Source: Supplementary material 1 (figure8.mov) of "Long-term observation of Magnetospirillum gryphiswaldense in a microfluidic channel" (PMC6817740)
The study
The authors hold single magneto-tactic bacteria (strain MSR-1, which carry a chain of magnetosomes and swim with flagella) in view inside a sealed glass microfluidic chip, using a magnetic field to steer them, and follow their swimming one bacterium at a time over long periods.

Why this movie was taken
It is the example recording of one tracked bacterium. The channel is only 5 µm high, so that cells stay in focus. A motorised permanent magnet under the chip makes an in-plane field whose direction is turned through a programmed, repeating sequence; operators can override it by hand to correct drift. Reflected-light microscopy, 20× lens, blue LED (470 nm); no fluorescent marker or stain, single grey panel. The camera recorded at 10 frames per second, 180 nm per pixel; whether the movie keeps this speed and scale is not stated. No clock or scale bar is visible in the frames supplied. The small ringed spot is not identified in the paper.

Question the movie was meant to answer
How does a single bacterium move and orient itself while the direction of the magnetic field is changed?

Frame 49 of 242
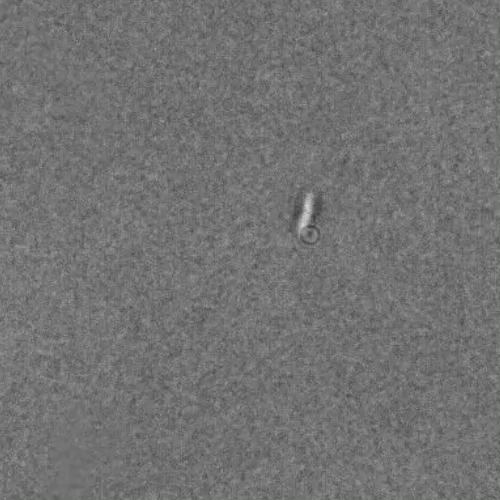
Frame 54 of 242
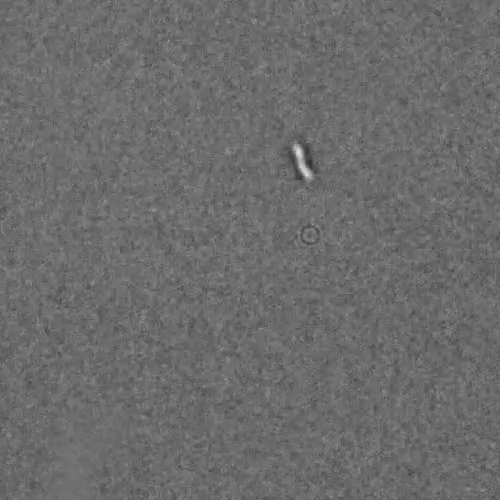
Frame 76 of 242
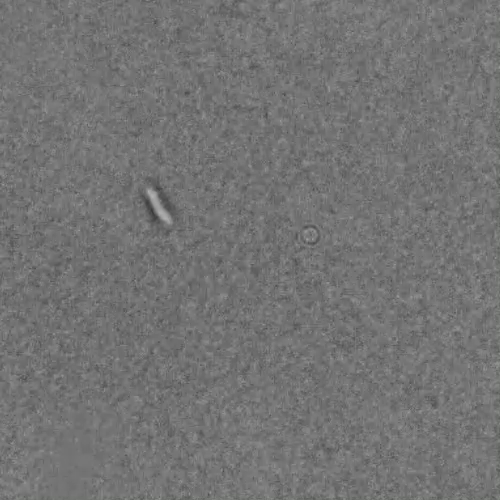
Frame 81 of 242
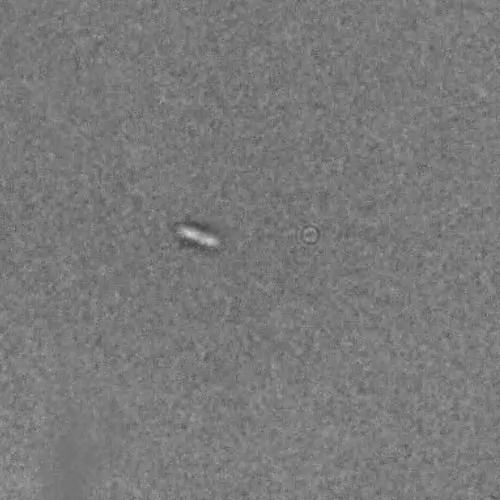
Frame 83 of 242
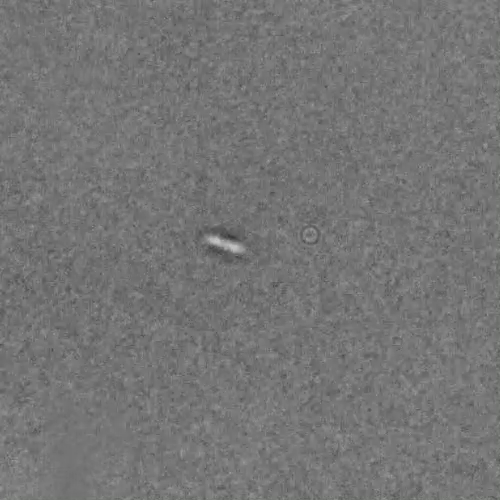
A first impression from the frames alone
The field may sweep a full 360°, with the cell's magnetic lag clipping each turn to about 330°. Seen: each turn measures about 325-335°, leaving a small wedge of headings that is never visited, and the axis barely turns for one step at every reversal. Reversals come about 41 movie frames apart, or roughly 17 distinct camera images. In mid-turn the axis rotates about 21° per image. Inference: 17 images at 21° is close to 360°, so the programme may reverse after one full field turn. A body pulled round by magnetic torque against drag has a relaxation time. If it follows a back-and-forth ramp with a steady lag L, linear theory says it stops short by about 0.7 L at each end. A lag of about 20°, suggested separately by the background light, would cut about 28° from 360°, leaving about 332° and a rounded turnaround. This would explain the unvisited wedge and the flat step without a motor pause, a magnet pause or the same lucky camera timing five times. It also fits the nearly closed figure of eight: abrupt reversals after only about 325-345° should carry the cell along the mid-sweep heading on every turn, and little such drift is seen. If right, the clipping itself measures the lag, and so the ratio of magnetic torque to rotational drag, without knowing the field angle. A deliberate field dwell at the ends remains an alternative.

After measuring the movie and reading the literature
Magnetic lag trims each full-circle turn
In this one bacterium every turn falls short of a full circle, most likely because the magnet swings through about a full circle and the cell follows it roughly a tenth of a second late; changing the field to prove this was not possible here.

The decisive experiment, changing rotation rate or field strength, cannot be done with this file, and there is no motor log. Everything below concerns one cell, five reversals and four complete turns.

A magnetotactic bacterium is a swimming compass needle: the field pulls its magnetosome chain round, water resists, and the body should trail a turning field. This movie lets that trailing be measured, because it seems to carry a second clock.

Only 101 of the 242 frames are distinct. The cell turns about 21° per image, back and forth. Four of four complete turns stop short of a circle, at 322-332° as sampled, and five of five reversals include a nearly flat step. The first reader's observation is confirmed.

The cell's angle alone does not reveal the cause. A full sweep with lag predicts held-out turns to 6.35°, a 330° sweep with a pause and lag to 6.60°, and errors are strongly correlated in time. The background decides. With the cell masked, its faint shading follows one nearly closed path to and fro, and a smooth function of a triangular angle explains 99.8% of it. I infer that it follows the magnet or motor below the chip. It turns sharply: pauses up to half an image are tolerated, while 1.5 images at least doubles the error. Its ends nearly meet, as a full circle requires, although with a very flexible curve it no longer fixes the sweep.

The cell reverses after the background five times in five, by 0.84-1.12 images, and any half of the field of view gives the same delay. With that timing and no pause, the cell's angle gives a sweep of 361° (355-369) and a relaxation time of 1.12 images, about 0.11 s at 10 frames per second. The implied lag of 23.6° predicts a 327° turn. Letting the pause vary widens the sweep to 336-366°, and 350° with half an image of pause fits equally well. One turn exceeds prediction by 13°, and the relaxation time varies between reversals. Small drift rules out only an unlagged, pause-free 330° sweep.

So the lag is well supported, the near-full sweep probable, and torque against drag the natural but unmanipulated cause.

The paper gives no sweep angle, lag or relaxation time (all ten figures viewed). Nearest opened work fits the same torque-drag equation to AMB-1 cells after field reversals and to fixed MSR-1. Two close papers could not be read. What is left is a modest new way of reading a known quantity, not new biology.

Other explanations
1. A ~325-330° sweep with an end pause of about 1.5 images. With lag, on the cell alone: held-out error 6.60 versus 6.35°, not decisive. With pure delay: 6.74 with sweep and pause preset, 7.11 when fitted. Background evidence is strongly against: error about 10,400 at 330°/1.5 images versus about 3,200-3,500 at the best settings (K 5-7). On simulated data a true 330°/1.5-image case was recovered 6 of 6 times; those simulations used a background curve fitted under 360°, a limitation. About 7%. Even here the cell still lags.
2. 345-356° sweep with a pause or motor rounding of half an image or less, plus the same lag. Not excluded; included within the claim, and about as likely as an exact, pause-free 360°.
3. 330° sweep, no pause, with lag: rms 10.3 versus 5.8. Rejected. Without lag it would also drift 85 px per period.
4. No lag: rms 22 with background timing. Rejected if the background marks the magnet.
5. Pure delay on a full sweep: held-out 7.40 versus 6.35. Disfavoured.
6. Flagellar motor pause: the cell keeps moving 20-28 px per image at images 33-34. Disfavoured.
7. Repeated file frames or lucky timing: only distinct images were used. Rejected as the whole cause.
8. Background driven by something that leads or trails the magnet by a fixed time: cannot be excluded; it would change the lag value. About 5%.

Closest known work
Nearest opened: PMC3861366 (passages). AMB-1 cells under periodically reversed fields; each U-turn is fitted with the overdamped torque-drag equation to give tau = f_r/(mu B). Same physics and ratio; differs in 180° field flips of known timing, not a swept field.
PMC5472611 (passages): fixed single MSR-1 cells in reversed fields, same equation; not swimming, no sweep. It states that an earlier study obtained the moment/drag ratio from cells in rotating fields.
PMC9365388 (passages): MSR-1 in microfluidic traps, U-turn radius from torque-drag balance; no sweep clipping in the passages read.
PMC13141824 (passages): image-based methods; no lag measurement in the passages read.
Not read: PMC1929029 (Erglis 2007, rotating field; not in the open collection) and Pichel 2018 (same chip and magnet; not found). Either may already hold the ratio.
Left as new: only the readout, namely truncation of a back-and-forth sweep plus the stray background light as field clock. Eight searches showed no such measurement.

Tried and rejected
Raw frame differencing (101 distinct images). Two axis estimators (same result). Free-timing cell fits: best at 360-367° without a pause, with 330° plus pause not far behind. Background-only fits over sweep, pause and harmonic number: pause constrained; sweep only weakly once 7 or more harmonics are allowed. Simulated controls: recovered to 5° and 0.25 image in nearly all runs, worst pause error 0.5 image. Pure delay, sine torque, shorter sweeps, per-reversal fits. Half-field backgrounds and held-out reversals: the first strengthened the delay, the second showed the cell alone cannot decide between sweeps. The first reader's drift argument rejects an unlagged, pause-free 330° sweep (85 px) but not 325-330° with a pause (4-12 px, versus 9 px for 360° with lag).

